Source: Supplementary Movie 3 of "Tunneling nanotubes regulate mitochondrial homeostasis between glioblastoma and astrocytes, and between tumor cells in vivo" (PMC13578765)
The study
The authors film human glioblastoma cells, alone or cultured with mouse astrocytes, and tumour cells in living mice, to study tunneling nanotubes (TNTs), thin membrane bridges between cells, and whether mitochondria pass through them.

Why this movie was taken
It is part of the basic description of TNTs in live, unfixed cells. Two populations of U251 glioblastoma cells are cultured together in 2D. Donor cells express mitoGFP (mitochondria, green) and LifeAct-BFP2 (F-actin, shown cyan). Acceptor cells express LifeAct-670 (F-actin, shown magenta) and carry no introduced mitochondrial marker. Left: the wider field. Right: a magnified view of the connection that the authors call a TNT, running between a cyan and a magenta cell. Spinning-disk confocal z-stacks. The printed clock runs from 00:00 to 07:12, apparently h:min; over 73 frames that is about 6 min per frame, although the caption says images were taken every 2 min. Scale bar 20 µm.

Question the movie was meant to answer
Which cells does the connection join, and how does it behave over time?

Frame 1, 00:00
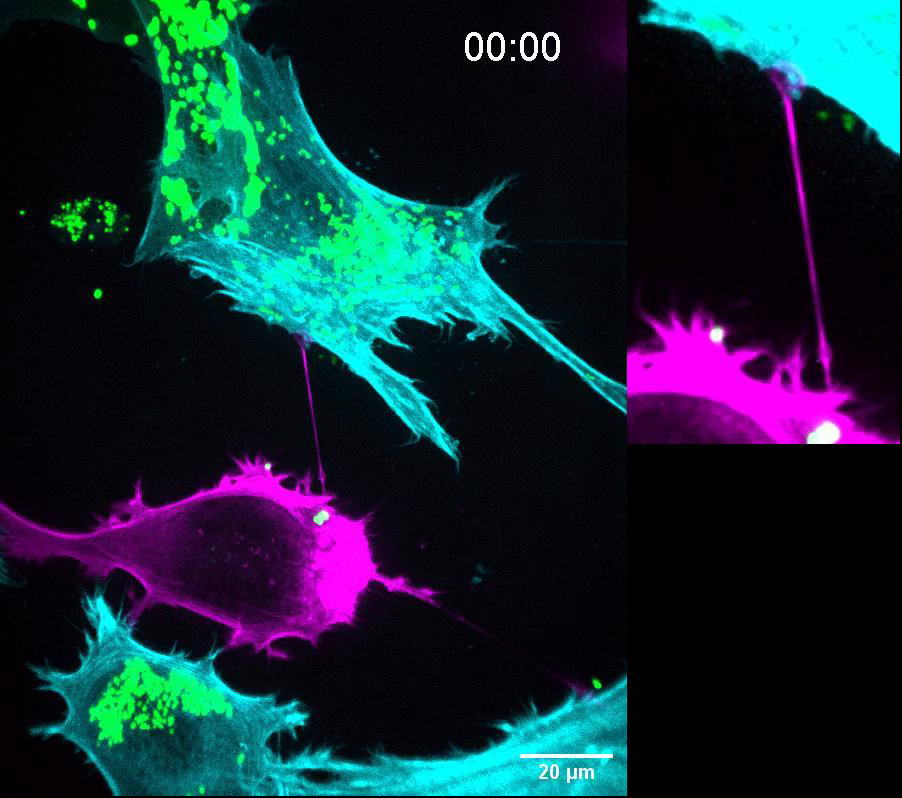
Glioblastoma cells in culture can be joined by tunneling nanotubes, thin F-actin-supported membrane bridges that in other work span the gap between cells without lying on the substrate and can carry vesicles or organelles. Here LifeAct reports whose actin fills a bridge: the BFP2 version marks donors, the 670 version the acceptor. MitoGFP marks donor mitochondria only, so the experiment can ask which cells are joined, how long the link lasts and whether mitochondria cross it.

At the start the bridge already exists, so its formation was missed. It spans about 32 µm from the spiky, filopodia-bearing margin of the acceptor to the donor's edge. Its shaft carries LifeAct-670 with no evident BFP2, so its actin probably comes from the acceptor, and that signal is stronger towards the donor than near the acceptor root. Its straightness suggests tension. At the donor it ends in a round bulb about 3.5 µm across, outlined by LifeAct-670 and partly overlapping donor BFP2. Neuronal nanotubes can open into the partner or push a closed tip into it (PMC6341166); which applies here cannot be seen. A second, fainter acceptor thread spans to another donor's edge, with a GFP-positive particle beside its far end.

Donor mitochondria are mostly short and rounded, and none is evident inside the bridge. The acceptor already bears two compact GFP-positive spots, without clear BFP2. They may be engulfed or attached donor fragments, since GFP-positive debris lies nearby, so they do not show transfer through the bridge.

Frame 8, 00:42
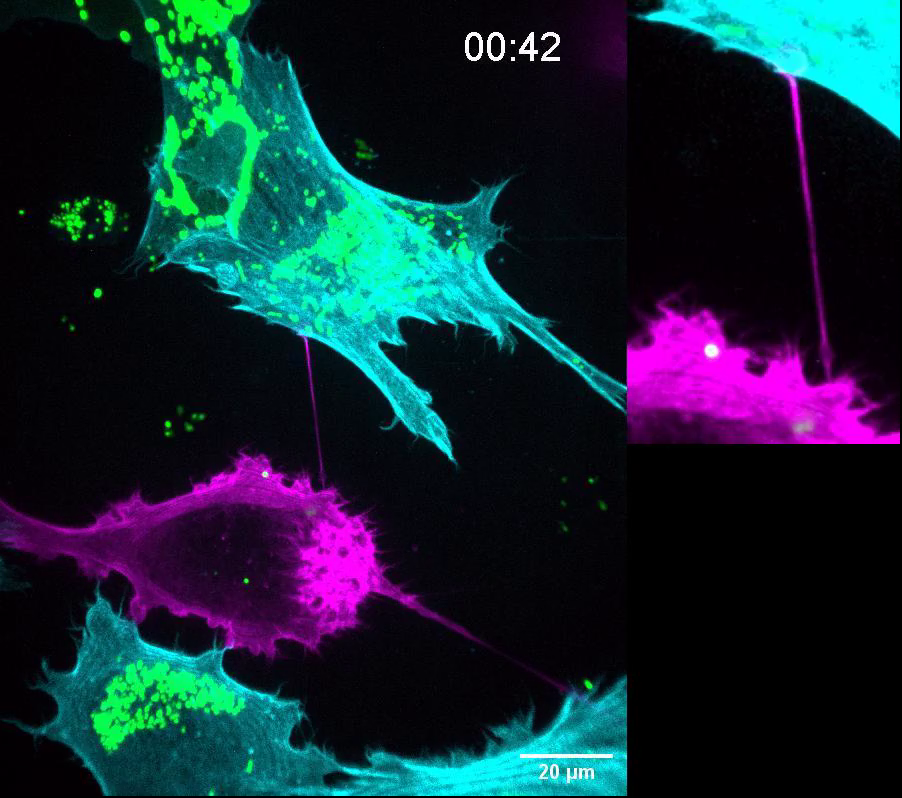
The bridge holds for 42 minutes while the cells at both ends remodel, so it behaves as a stable, probably tensioned link rather than a probing filopodium. It stays straight, keeps nearly the same length and still carries LifeAct-670 without evident BFP2. Its terminal bulb keeps roughly its width but now lies almost wholly over or under the donor's margin, as both move about 2 µm. That closer apposition would fit a docked or pushed-in tip, but does not show fusion. From 00:06 a small LifeAct-670 swelling, 1–2 µm wide, also sits on the shaft just outside the acceptor. It contains no GFP, so it is not a marked donor mitochondrion; it may be a membrane or actin bead at the root.

The acceptor's dense cortical actin opens into a lacy, ruffled meshwork. Its second thread grows thicker and brighter towards the lower donor, suggesting that more acceptor actin is entering that process.

No mitochondrion is seen crossing. GFP-positive particles beside the bridge change from frame to frame and vanish, as floating debris would, whereas the one at the second thread's donor end stays put. The acceptor's larger GFP-positive spot fades progressively, perhaps through degradation or acid quenching in a lysosome, or by leaving focus. A small new spot, present on or in the acceptor since 00:06, has stayed put; its origin is unknown.

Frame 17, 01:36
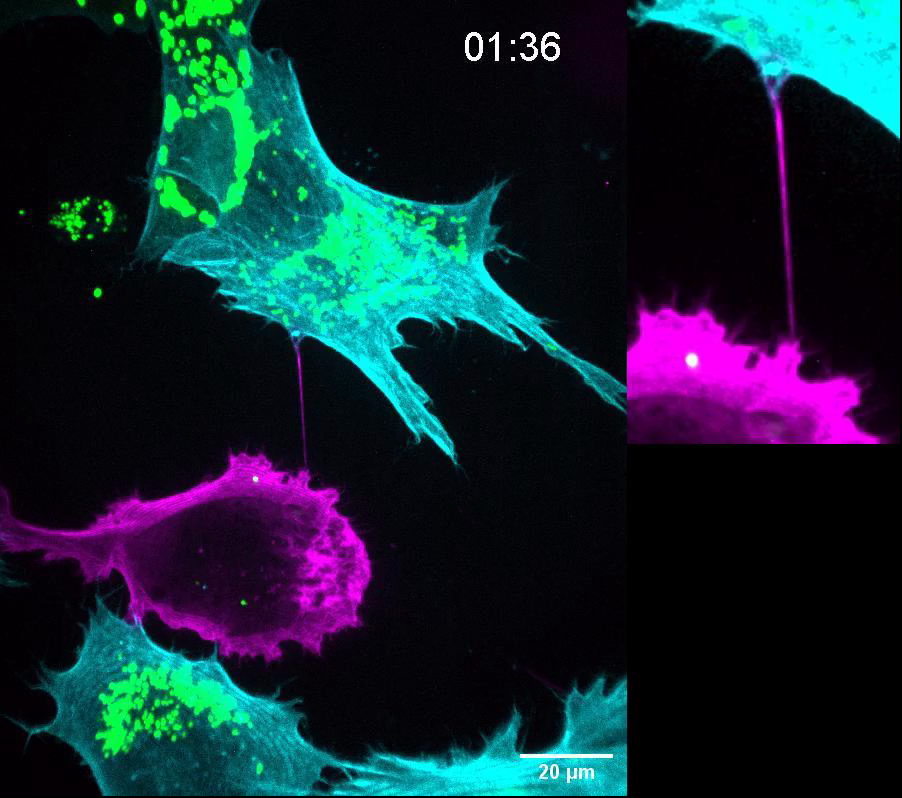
The two acceptor links now part ways: the bridge holds while the donor remodels around its tip, and the second thread fails. From about 01:12 the donor cortex draws out around the bridge tip into a small forked cone where LifeAct-BFP2 and LifeAct-670 overlap. Tension probably tents the cortex through a strong adhesion, or the donor assembles actin around the docked tip; overlap still does not prove fusion. The round LifeAct-670 bulb remains beyond the cone, within the outline of the donor. The shaft is still mostly acceptor actin. It shortens from about 31–32 to 28 µm between 01:12 and 01:18, as the swelling at its root merges into the advancing acceptor margin, and reaches about 27 µm by 01:36. It stays straight, so it seems to adjust its length under load.

The second thread loses its acceptor root between 00:48 and 01:00, leaving a fading remnant by the lower donor as the acceptor edge rounds up. Its earlier thickening therefore did not signal stabilisation. Meanwhile the GFP-positive particle at its donor end travels about 7 µm outward beside the remnant, then fades by 01:06. A surface-attached donor fragment carried by the slackening thread would do this; transport inside it is not shown.

No mitochondrion is seen crossing the bridge. The acceptor's fading GFP-positive spot is gone; the compact marginal one persists.

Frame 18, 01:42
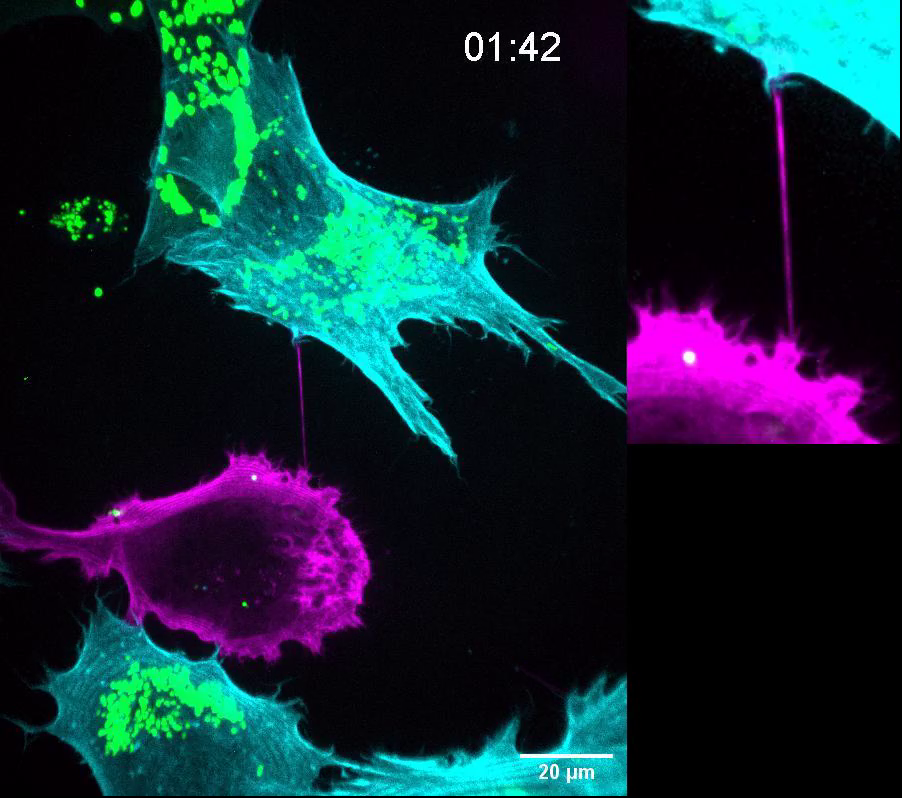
The bridge holds while the donor side of its junction rearranges within about six minutes. The forked donor cone shortens into a low collar, with a short BFP2-positive strand running sideways beside the tip. Shaft carrying mostly LifeAct-670 now reaches closer to the donor edge, and the faint round LifeAct-670 bulb is still there beyond it. Donor actin at the junction is therefore probably turning over, or the tented cortex has partly relaxed. One frame cannot separate these, and a slight tilt or focus change could exaggerate the difference. The cone is labile, yet the contact survives its change. The shaft remains straight at about 26 µm, consistent with continued tension, and fusion is still undetermined.

No mitochondrion is evident in the shaft. A new GFP-positive spot appears at the acceptor margin near its tail, some 44 µm from the bridge base. Drifting donor debris that landed there is a likelier source than transfer through the bridge. The older marginal spot persists.

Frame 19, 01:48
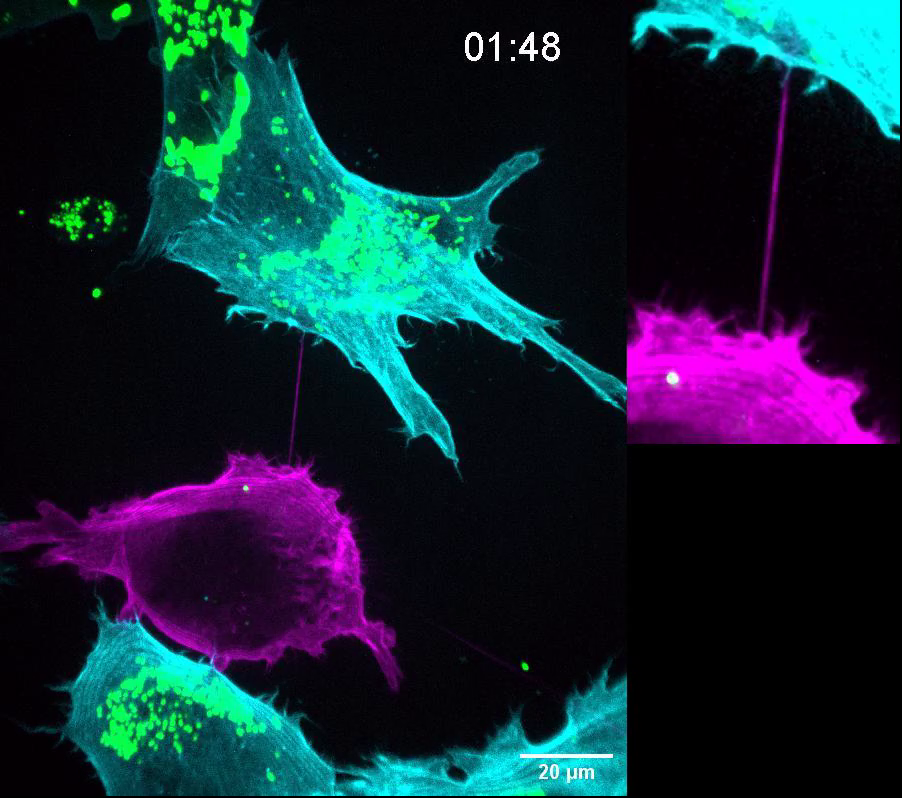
The bridge is still in place after what is probably a break in the recording. Between 01:42 and 01:48 every cell changes at once, by as much as an hour or more of ordinary frames would bring: the neighbouring donor's mitochondrial ring becomes a crescent, the lower donor presses up towards the acceptor, and the acceptor's front and tail are reshaped. The printed clock counts this as one six-minute step, so the differences cannot be timed or watched happening.

Across the gap, the bridge's acceptor base lies about 3 µm further along the margin, its tilt has reversed, and it spans about 28 µm. Root sliding, cortical flow or whole-margin movement could all do this. The donor collar, side strand and round terminal bulb are gone, leaving the tip at a nearly smooth edge. LifeAct-670 in the donor-side shaft is about half as bright, so the link has probably lost acceptor actin there. Persistence of one bridge is the simplest reading, but replacement during the gap cannot be excluded.

The acceptor's front is less lacy and a process about 12 µm long now projects from its lower side. Its marginal GFP-positive spot lies about 3 µm further inward, and the tail and central spots are no longer evident. A longer stretch of the second thread's remnant shows, with a GFP-positive particle beside it. No mitochondrion is evident in the bridge.

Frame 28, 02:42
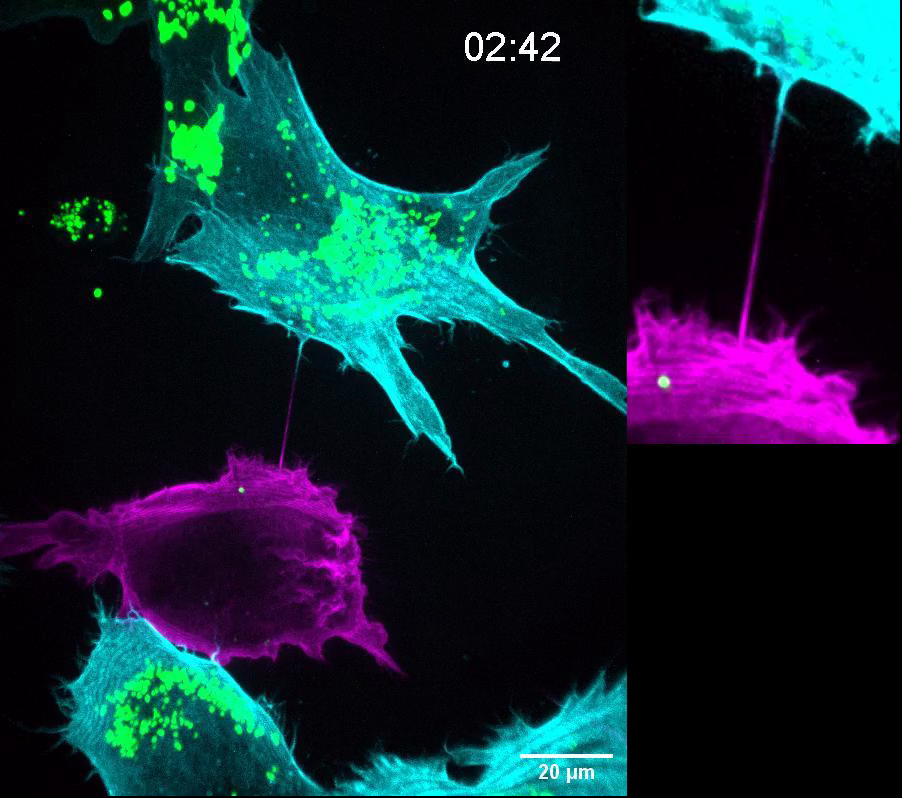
The donor is now building actin along the bridge itself, so a link mostly supported by acceptor actin becomes a composite of both. After a quiet start, a LifeAct-BFP2 strand emerges from the donor edge at 02:06, briefly carries a side hook, then follows the shaft. By 02:42 it tapers over roughly 8–9 µm, nearly a third of the span. LifeAct-670 there falls by about half again, while it rises near the acceptor root, so acceptor actin that was once strongest towards the donor is now strongest at its own end. The bridge stays near 28 µm, which favours donor actin advancing along the existing shaft over simple stretching. A donor protrusion sliding beside it, or actin entering a shared lumen, would look alike; neuronal nanotubes are often bundles of finer tubes (PMC6341166). Fusion remains open. The acceptor base moves about another 2 µm along its margin.

The second thread's remnant draws down to a short, faint piece at the lower donor's edge, and the GFP-positive particle beside it disappears after 02:30. The acceptor's lower process swings outward by about 3 µm. Two donors' overlap opens into gaps as the upper one's mitochondrial crescent compacts, probably as that cell retracts. A donor beneath the acceptor closes against its lower edge, where the two LifeActs overlap along a direct contact. No mitochondrion is evident in the bridge, and the acceptor's older GFP-positive spot persists.

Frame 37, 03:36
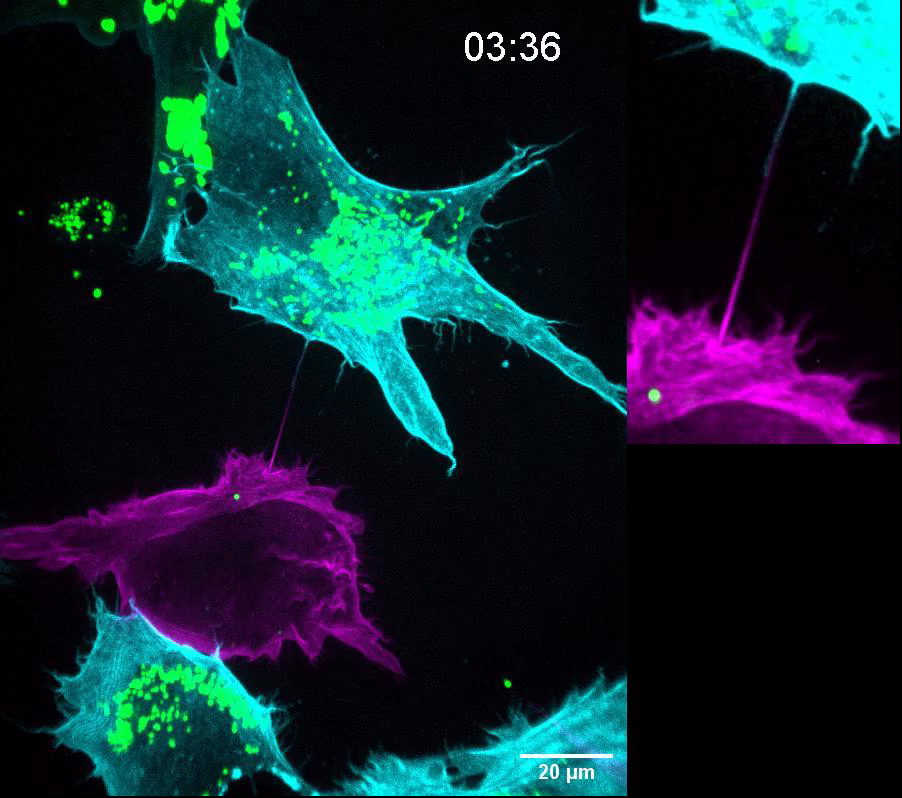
The bridge settles into a two-part link, with donor actin over roughly the donor-side third and acceptor actin over the rest. The LifeAct-BFP2 strand reaches only about 2 µm further, to roughly 10 µm, while it dims and its basal cone narrows. Donor assembly has probably slowed, so this looks less like steady invasion of the shaft than at 02:42. A persistent boundary fits two abutting or overlapping protrusions, but would not exclude a continuous membrane.

The ends move apart in sequence: the donor junction slides first, then the acceptor root shifts about 2 µm, mostly after 03:24. The acceptor's GFP-positive spot moves with the root, supporting transport by a shared cortical flow or margin movement. The bridge tilts further yet stays straight, at about 29 µm, so it still probably bears tension.

Nearby donor filopodia extend and splay without reaching the acceptor, and the acceptor's lacy front subsides further. GFP-positive particles pass beside the bridge at 03:12 and vanish; no mitochondrion is evident inside it.

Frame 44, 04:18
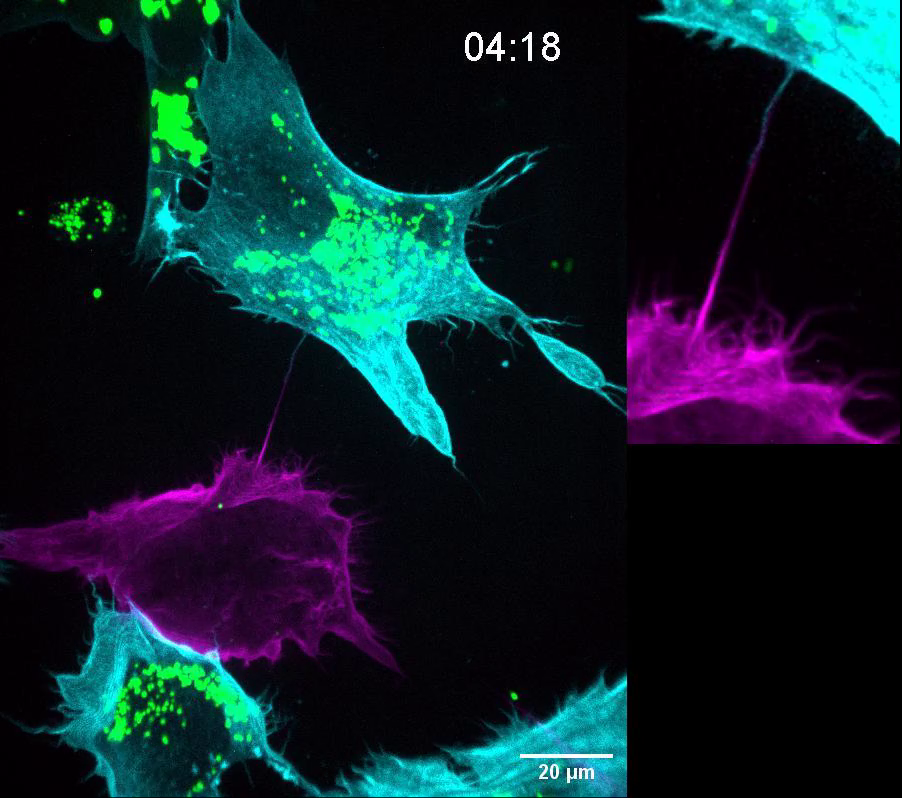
The bridge keeps joining both cells, but it is no longer straight. From about 03:54 it bends within its donor-side segment. The clearest bend settles roughly 5 µm from the donor, inside the BFP2-positive stretch, with a weaker one at 9–11 µm, near where acceptor actin takes over. The acceptor-side shaft stays straight. A donor-side actin bundle that is weaker or less loaded than the acceptor's would deform there; because the main bend is not at the boundary, it gives little support to a simple hinge between two abutting protrusions. Local slackening is an alternative, and fusion remains open. Tension along the whole shaft is therefore less certain, although the length still holds near 29–30 µm.

On the donor-side third, LifeAct-BFP2 fades to a faint mix with LifeAct-670 and the basal cone flattens, so donor actin is probably thinning without the link breaking. The acceptor root moves another 2–3 µm while longer, curling filopodia grow around it. The acceptor's GFP-positive spot moves about 4 µm, further inward than the root, so they do not share one simple flow.

Elsewhere, the bridged donor's lateral process narrows to a stalk with a swelling beyond it, probably as it retracts. The second thread's remnant runs onto the lower donor, and a GFP-positive particle stays near its free end, so not all such particles drift freely. No mitochondrion is evident in the bridge.

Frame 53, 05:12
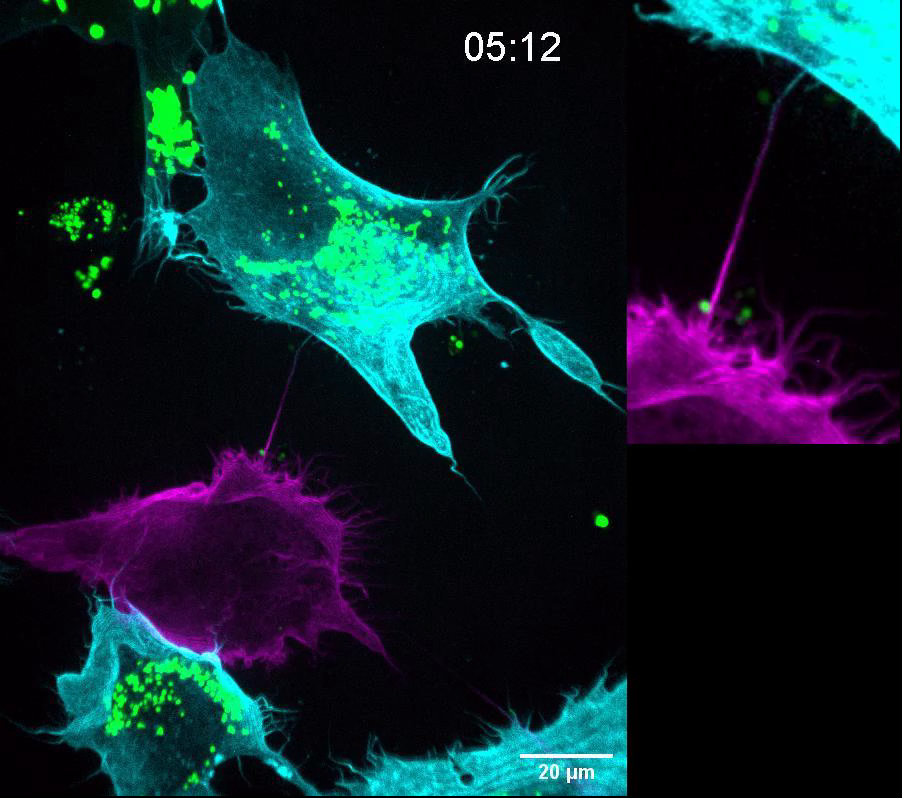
The bridge survives as donor actin fades from its outer reach. LifeAct-BFP2 roughly halves between 8 and 11 µm from the donor but changes little in the first 4 µm, while LifeAct-670 in the outer stretch barely rises. Thinning of the donor bundle therefore explains the change better than advance of acceptor actin, although bleaching may contribute. The bend stays about 5 µm from the donor and sharpens slightly, as the donor junction slides about 1 µm one way and the acceptor root drifts about 1.5 µm back along its margin. Length falls only slightly, to about 28 µm. A bend that persists in place beside a straight acceptor-side shaft fits a softer donor segment, but does not decide about fusion. The acceptor's filopodia lengthen and curl beside the root.

Two or three GFP-positive particles appear around the root by 05:12, one apparently touching it. None was seen travelling along the shaft, and free clumps cross the medium from 04:42, so passing debris is likelier than transfer. The acceptor's long-lived GFP-positive spot is no longer evident after 04:36, through quenching, degradation or focus.

The second thread's remnant shows more clearly beside the lower donor, with a gap to the acceptor remaining. The GFP-positive particle near its end creeps to the donor margin and fades from 04:42, perhaps leaving focus.

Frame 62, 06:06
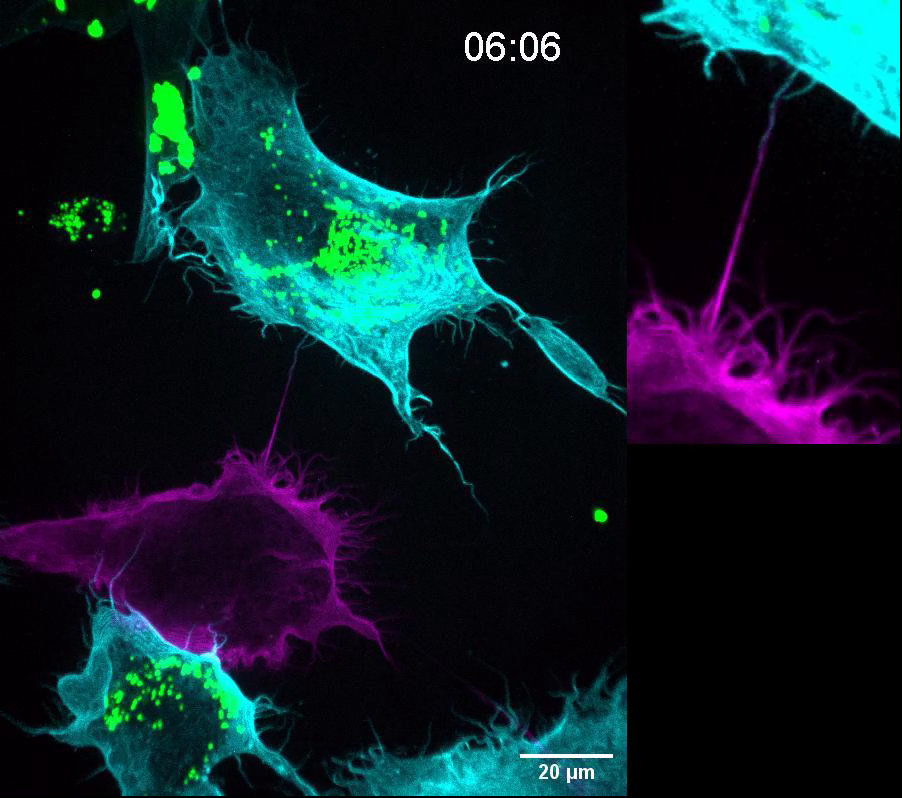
The bridge survives while its donor cell lets go of nearby substrate, so the link does not depend on a quiescent margin. From about 05:36 the donor's broad lower process thins into a kinked, probably retracting strand, and by 06:00 short curling filopodia fringe the edge around the junction. The lower donor's edge also dims and draws back, exposing more of the second thread's LifeAct-670 remnant. Shared adhesion loss or imaging stress could explain both.

The bridge still spans about 27–28 µm. Its donor-side segment turns wavy, with mixed LifeAct-BFP2 and LifeAct-670 over roughly 8–10 µm, while the acceptor-side shaft stays straight. LifeAct-BFP2 there is faint at 05:54 and begins to recover from 06:00, so donor actin in the bridge fluctuates rather than simply being lost, and this part probably carries less tension. A short donor filopodium lies against the shaft beside the junction, making it look branched. Fusion remains unresolved.

The GFP-positive particles at the acceptor root are gone by 05:24 and other clumps come and go, strengthening the debris reading for those. No mitochondrion is evident in the bridge.

